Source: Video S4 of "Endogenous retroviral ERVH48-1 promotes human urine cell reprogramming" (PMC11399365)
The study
The authors reprogram human urine cells into induced pluripotent stem cells (UiPSCs) with non-integrating plasmids, with or without the endogenous retroviral gene ERVH48-1, and test what the resulting lines can become.

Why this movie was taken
It belongs to the test of mesodermal potential, in which UiPSC lines and the human embryonic stem cell line H1 were put through a cardiac differentiation protocol (CHIR99021 on day 0 for 24 h, IWP2 on day 5, maintenance medium from day 7). This culture comes from UiPSC-P, a control line from donor P made with a GFP plasmid in place of ERVH48-1. The text cites the movies with day 15 of differentiation; the exact day of this recording is not stated. It is one field in transmitted light; no fluorescent marker is described for it. The blue circle and crosshair are an overlay, not part of the sample. No scale bar, clock or frame interval is given.

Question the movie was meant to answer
What do the cells in this differentiated culture do during the recording, if anything, and where in the field?

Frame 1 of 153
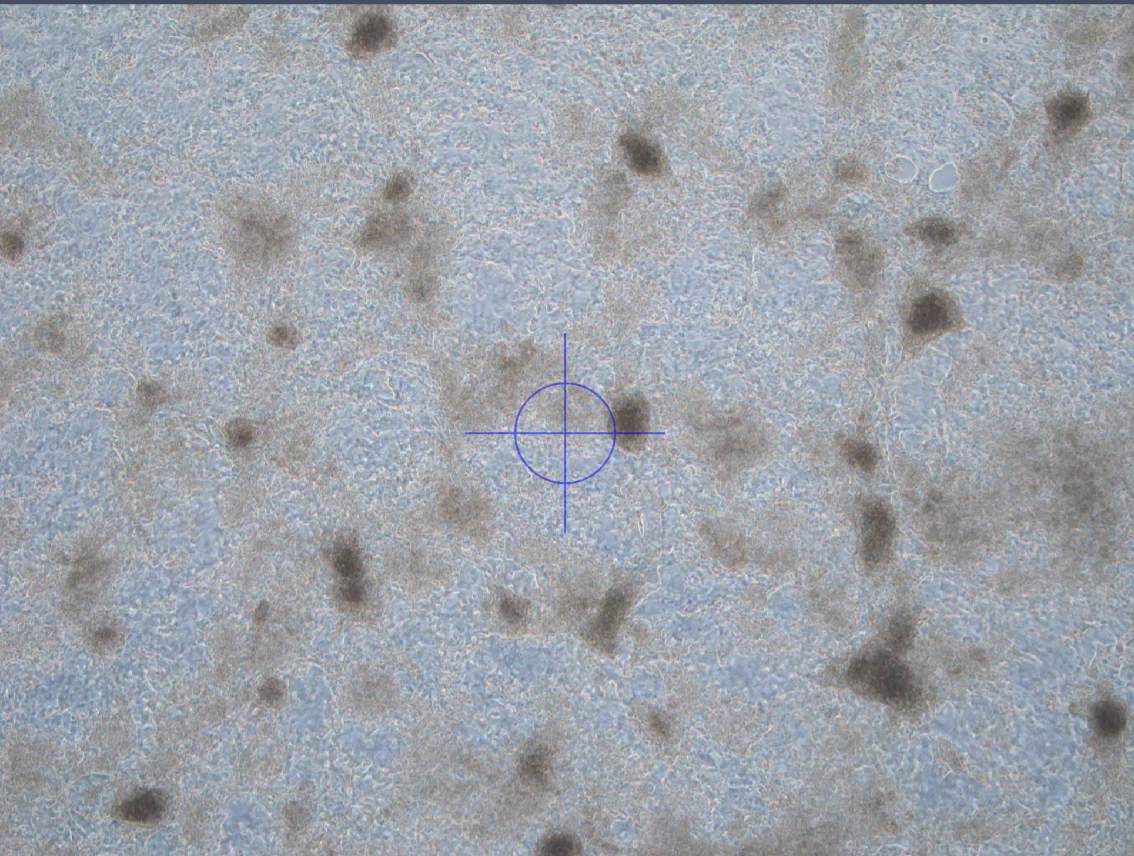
The culture is a continuous sheet of cells descended from reprogrammed urine cells, thickened in many places into dense mounds where cells have piled up and block the transmitted light. Several mounds are drawn out or joined in a rough line, as in the close-up, where a thick ridge runs between them. The mounds may be cardiomyocyte clusters, but other mesodermal or stromal cells, or compacted dying cells, could look the same without a marker.

In this kind of protocol, CHIR99021 inhibits GSK3, stabilising β-catenin and pushing pluripotent cells toward mesoderm. IWP2 later blocks Porcupine, so cells stop secreting active Wnt and cardiac progenitors can form. Immature human cardiomyocytes then fire spontaneously: each action potential admits calcium, the sarcomeres shorten, and gap junctions pass the excitation to coupled neighbours. A beating patch therefore tugs rhythmically on the passive cells around it.

The movie asks whether this control line, made without ERVH48-1, has produced such contractile tissue, and whether any beating is local or shared across the sheet. For now the layer is confluent and structurally mixed. One still frame cannot show contraction, so its cardiac function remains open; repeated, reversible displacement of mounds or sheet would be the telling evidence.

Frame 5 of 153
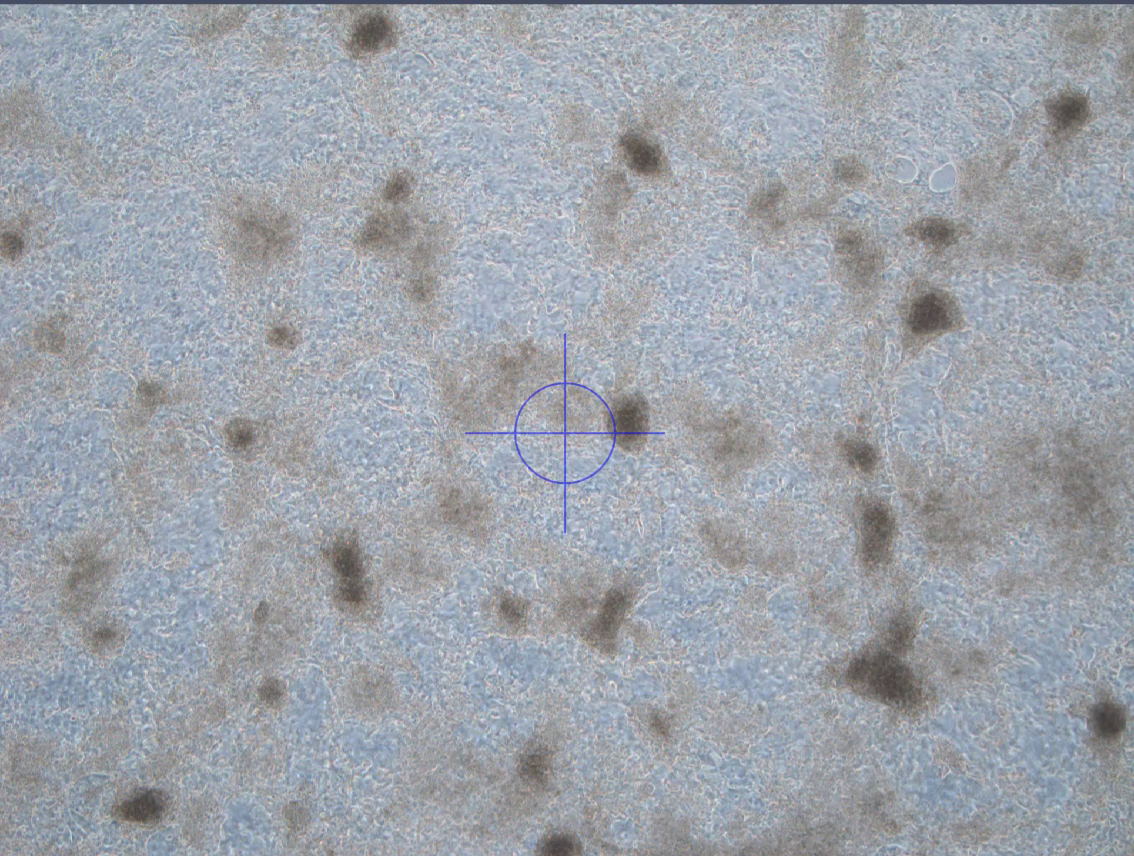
The sheet is already deforming, weakly and unevenly. Between frames 1 and 5 the diffuse thick tissue beside the right-hand line of mounds slides toward the forked mass by roughly a twentieth of the width of the compact mound at the margin, and a small dense spot at its lower margin becomes more distinct. The half of the sheet that holds the forked mass moves a little the same way, while the opposite half moves about half as much. Most of this happens by frame 3, then the movement slows.

A shift that differs from region to region is deformation within the layer, since stage drift would carry everything equally. It fits the start of a twitch: in immature heart cells an action potential admits calcium, sarcomeres shorten, and attached neighbours are pulled along. The movement has not yet reversed, so slow settling of the tissue is also possible, and the moving tissue could be pulled from elsewhere rather than contracting itself.

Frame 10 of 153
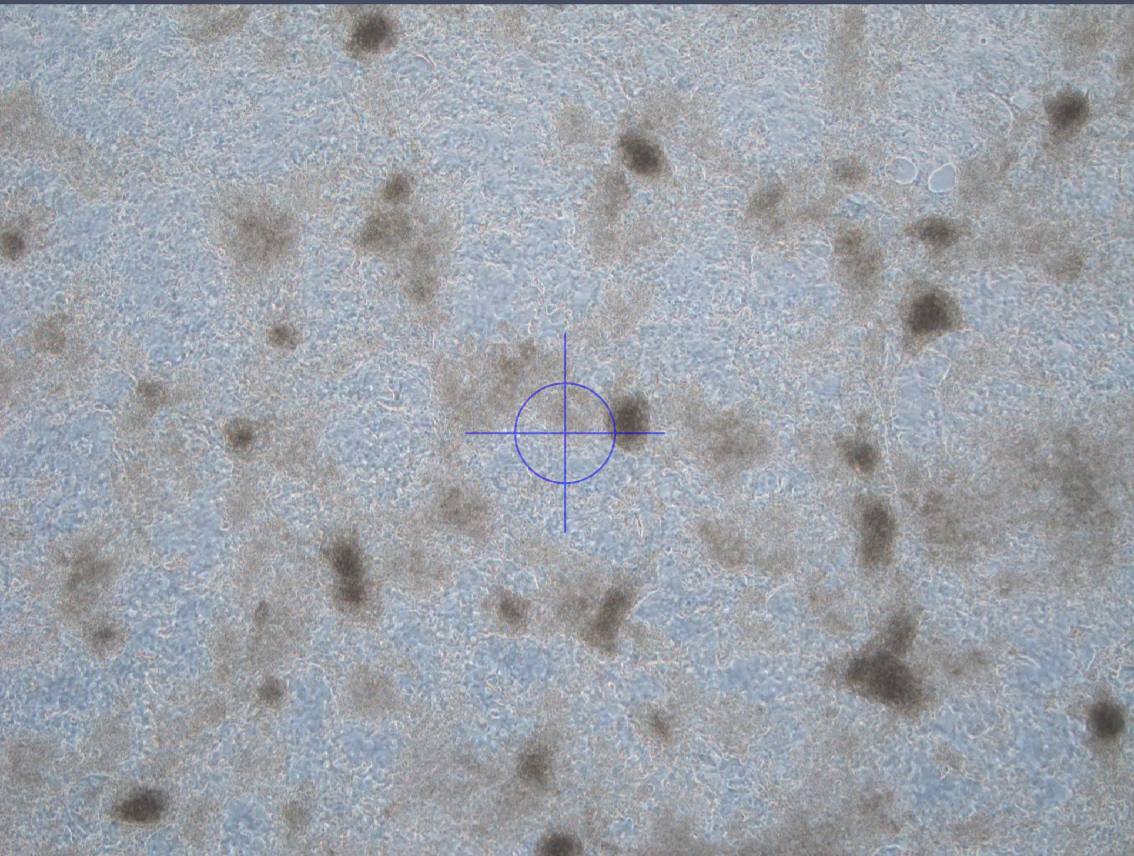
The sheet makes a brisk, shared pull between about frames 5 and 9. Nearly all of the field shifts in one general direction, and on the right the tissue moves inward toward the forked mass. The diffuse thick tissue moves most, reaching about a seventh of a compact mound's width from its most relaxed-looking position. The mound at the margin moves about half as far, and the forked mass and the other mounds of the line move less. By frame 10 the diffuse tissue has begun to go back.

The half of the sheet that holds the forked mass moves first, and the opposite half follows about two frames later. Coupled cardiomyocytes would explain this: gap junctions pass excitation across the layer, and regions shorten with slightly different delays. The compact mounds may be carried by the tissue around them, since they shift without clearly changing size. Without a marker, active and passively pulled cells cannot be separated.

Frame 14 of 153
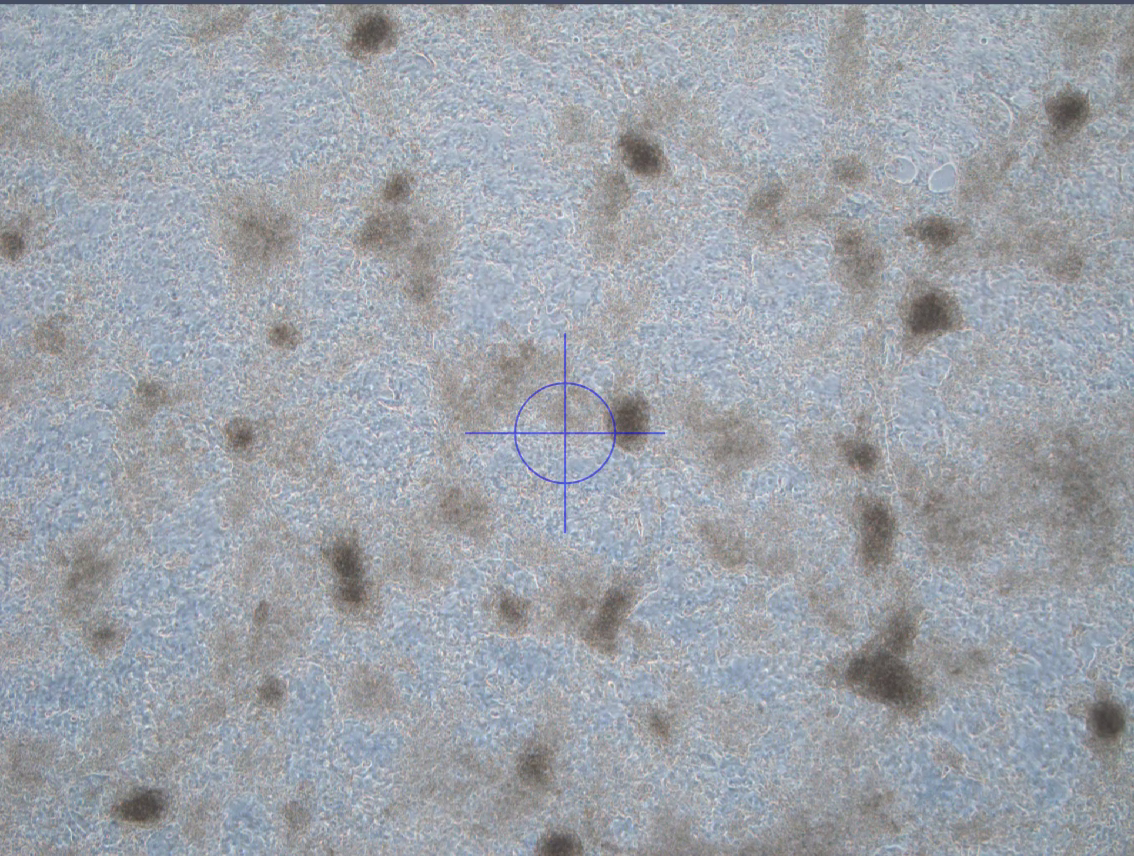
The sheet is recoiling. From frame 10 to frame 14 the diffuse thick tissue beside the right-hand line of mounds moves back the way it came, its small dense spot fades as it leaves focus, and the mound at the margin starts outward again. The half of the sheet opposite the forked mass lags and is still largely displaced at frame 14, just as it was later to be pulled.

A reversal along the same general direction is what an elastic tissue does when the pull on it falls. In cardiomyocytes this follows calcium being pumped back into stores and out of the cell, so that sarcomeres relax and the stretched matrix springs back. Migration or compaction would not undo itself within a few frames. Advance and recoil both spread over much of the field, so the movement is not confined to the diffuse patch, although that patch shows it best. A repeat is still needed before calling it rhythmic.

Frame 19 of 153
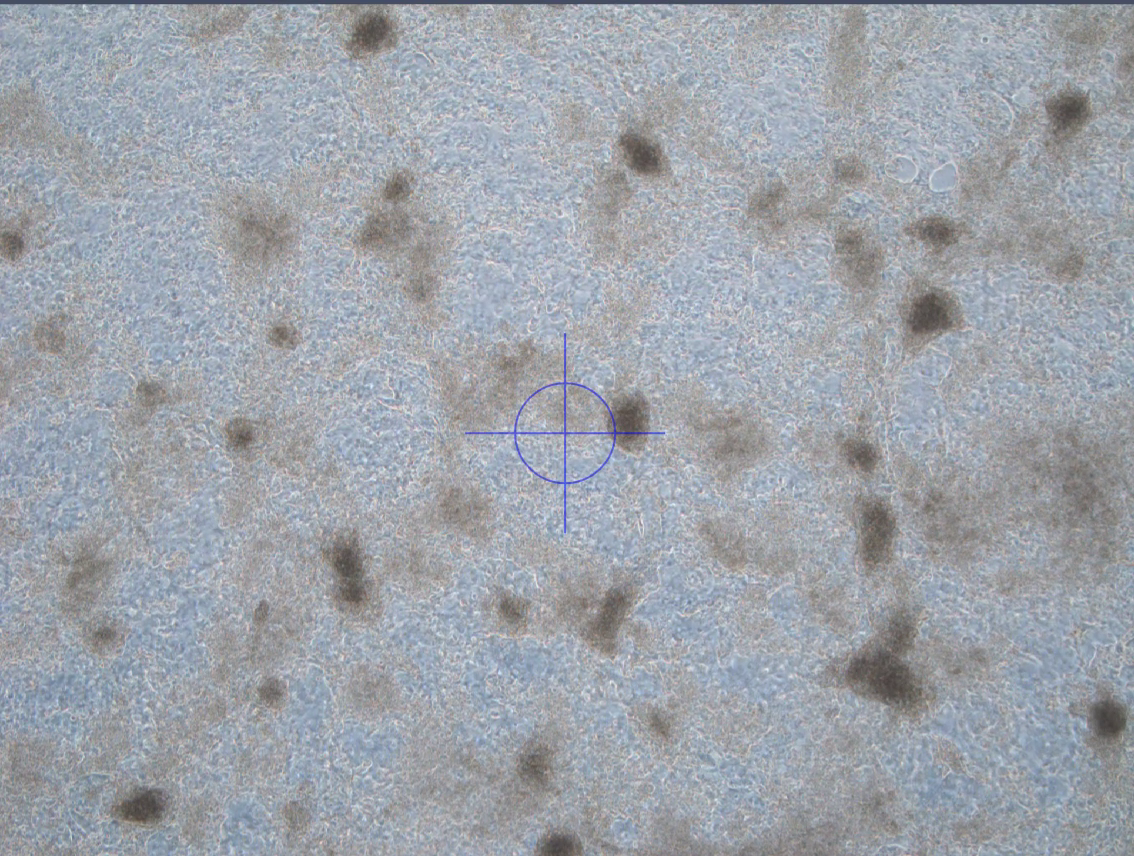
The tissue completes its first visible cycle and starts another. The sheet recoils to its starting shape by about frames 17 to 18, the opposite half now catching up, and the mound at the margin is back where it began. By frame 19 the half that holds the forked mass is already moving forward again. One cycle therefore takes close to 18 frames and leaves no lasting deformation.

A return followed by a renewed pull favours beating by coupled, spontaneously firing cells over noise, settling or migration. The cycle is not a simple twitch and rest, however: the forward movement came in two steps with a pause around frames 3 to 5, while the return ran on with little pause. Two groups of cells may shorten a few frames apart, or the pause may be the true resting position, with the sheet drawn first one way and then the other. The frames do not decide between these.

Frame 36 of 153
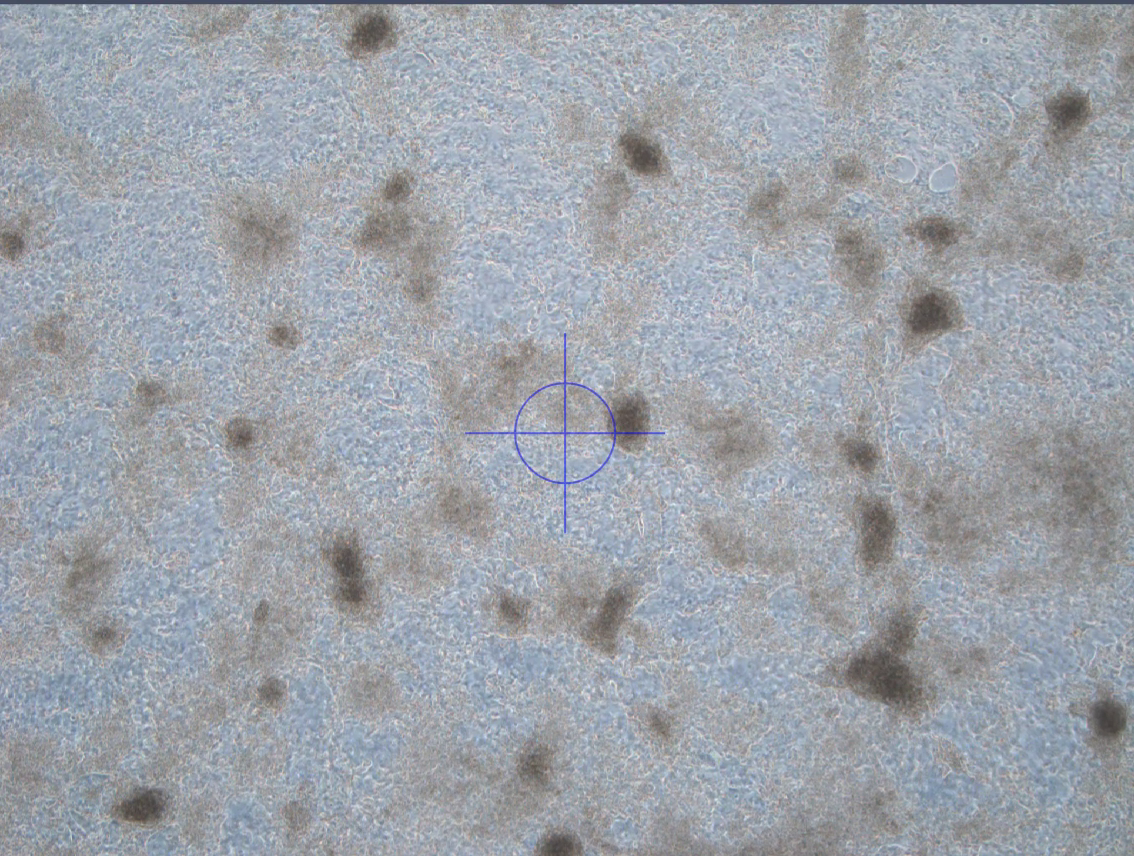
The sheet beats a second time. The mound at the margin is displaced inward from about frame 24 to frame 32, the diffuse thick tissue slides toward the forked mass and back, and by frames 34 to 36 every region has returned. The tissue at frame 36 has the same shape as at frame 1, so the muscle-like movement is fully elastic and the architecture is unchanged.

The second pull follows the first by about 17 to 18 frames, again led by the half that holds the forked mass, which suggests a common trigger. Spontaneously firing cardiomyocytes linked by gap junctions are the likeliest source. At ordinary video speed (25 to 30 frames per second, not stated), this would be about 1.4 to 1.7 beats per second, and the mound's displaced phase about 0.3 s. In other work, single human iPSC-derived cardiomyocytes averaged 0.8 beats per second with beats about 0.26 s wide [PMC3356329], so the duration is plausible and the rate somewhat fast.

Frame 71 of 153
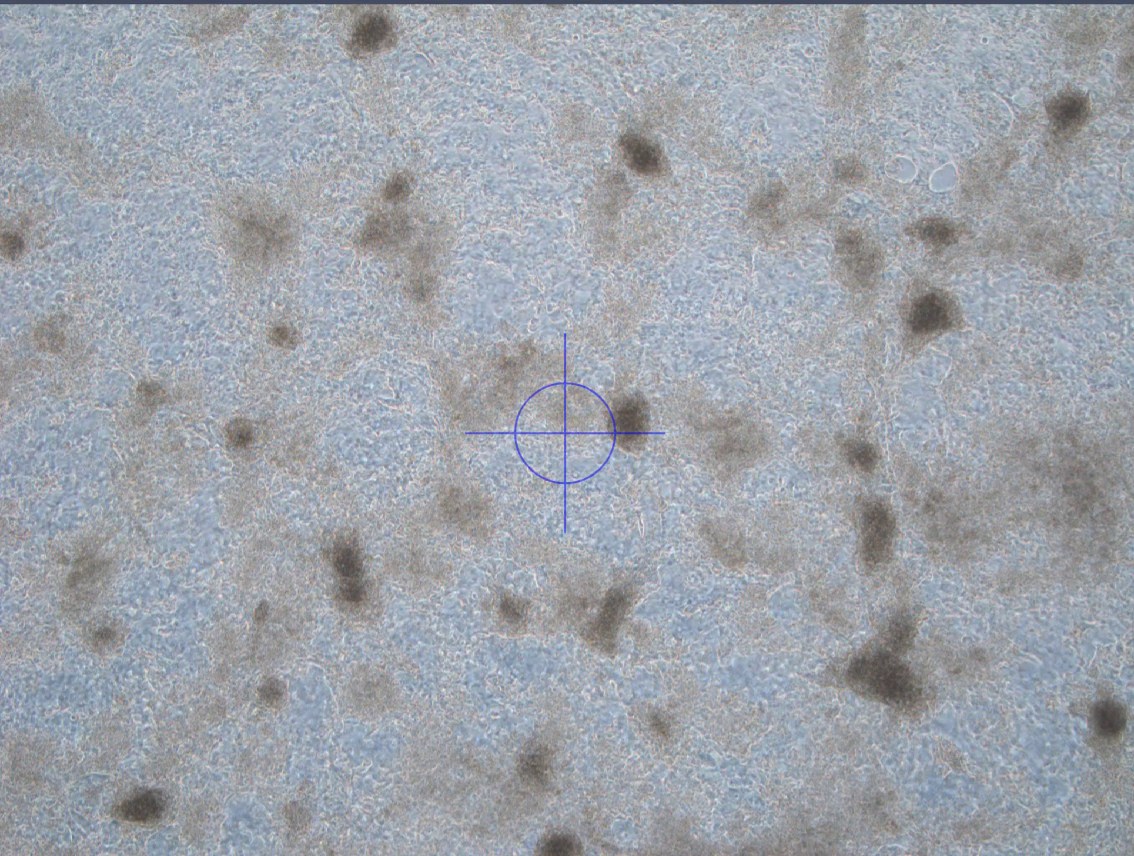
The sheet beats twice more and relaxes fully each time. The mound at the margin is displaced at about frames 42 to 50 and again at 60 to 68, while the diffuse thick tissue beside the right-hand mounds makes the largest excursion toward the forked mass. Its small dense spot sharpens with each pull and fades with each recoil, because the soft tissue moves through focus. Thick tissue in the left part of the field shifts on the same rhythm, and by frame 71 the sheet matches its shape at frame 36.

The spacing stays near 18 frames, as expected if one dominant pacemaker group drives coupled cells. The compact mounds take part, but the linked ones move much less than the soft tissue around them. They may be stiff, firmly attached or passively carried; darkness and compactness alone do not mark out the beating cells.

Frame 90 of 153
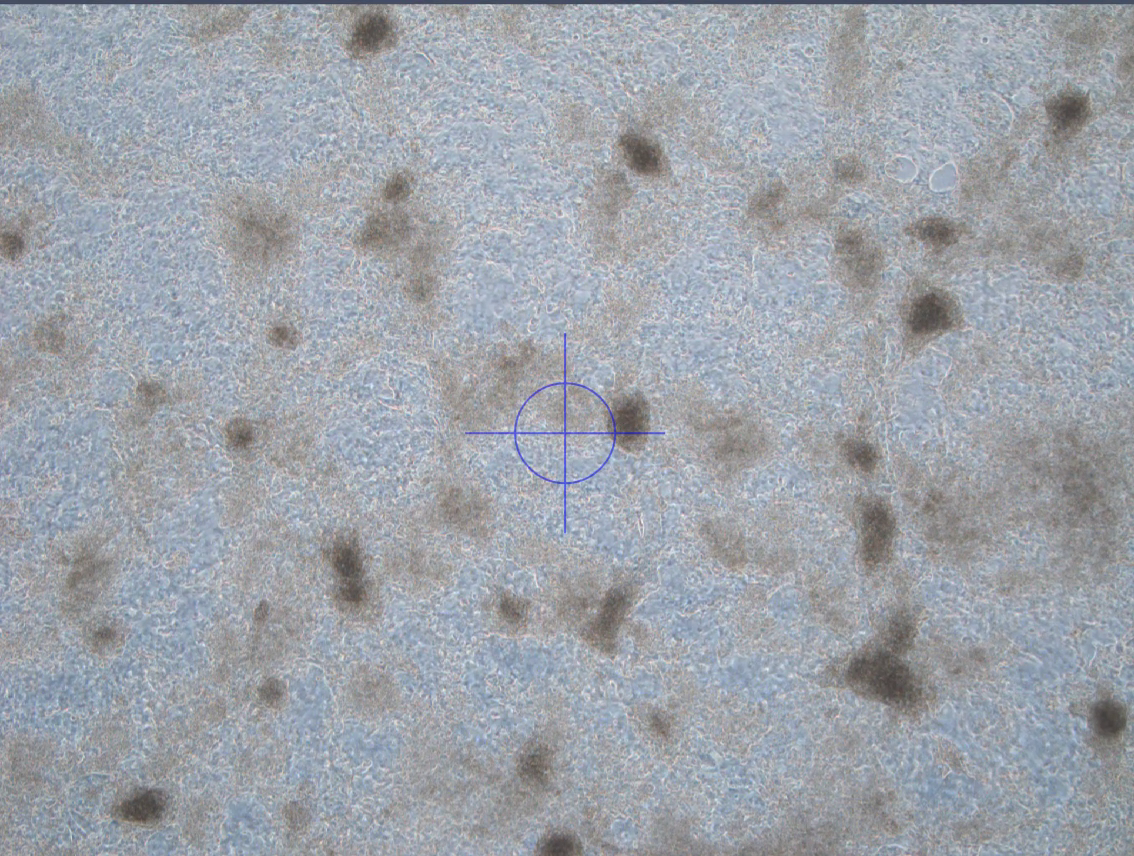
The sheet beats once more in this interval. It is pulled from about frame 78 to frame 86, judged by the mound at the margin, and has recoiled almost completely by frames 88 to 90. At the height of the pull the diffuse thick tissue is displaced several times further than the forked mass, and the half of the field that holds the forked mass again leads the opposite half. Frame 90 is close to frame 71 in shape because both fall near the same point of the cycle.

The unchanged relaxed shape is therefore the end point of a full cycle. It shows that relaxation is complete within each beat: in cardiomyocytes, calcium is cleared, cross-bridges let go and the matrix restores the sheet before the next pull. Neither the amplitude nor the spacing visibly fades, so there is no sign of fatigue or detachment.

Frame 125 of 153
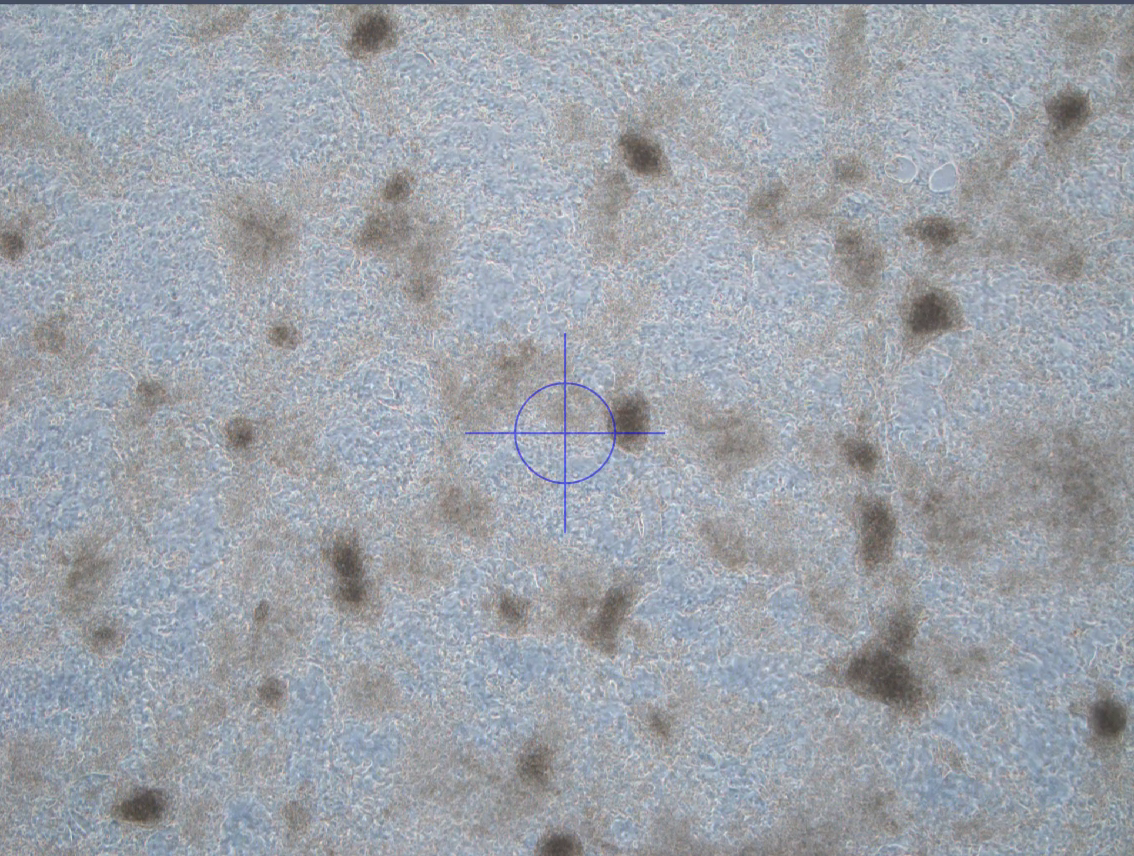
The sheet beats twice with the same strength and order as before. The mound at the margin is displaced at about frames 96 to 104 and 114 to 121, and both times the tissue returns fully, so frame 125 matches frame 1. The diffuse thick tissue beside the right-hand mounds is displaced and its small lower spot sharp slightly ahead of the mound, for example from about frame 111 to frame 118, then both recoil. The half of the sheet opposite the forked mass moves last.

A constant order from beat to beat suggests a stable path of activation or a stable mechanical lag, rather than several areas firing independently. In other human iPSC-derived cardiac sheets, excitation spreads from one region while contraction starts at several sites after different delays [PMC7511828], which could produce such a lag. Calcium-driven shortening of coupled cardiomyocytes remains the best explanation, but cell identity and electrical spread are inferred from movement alone.

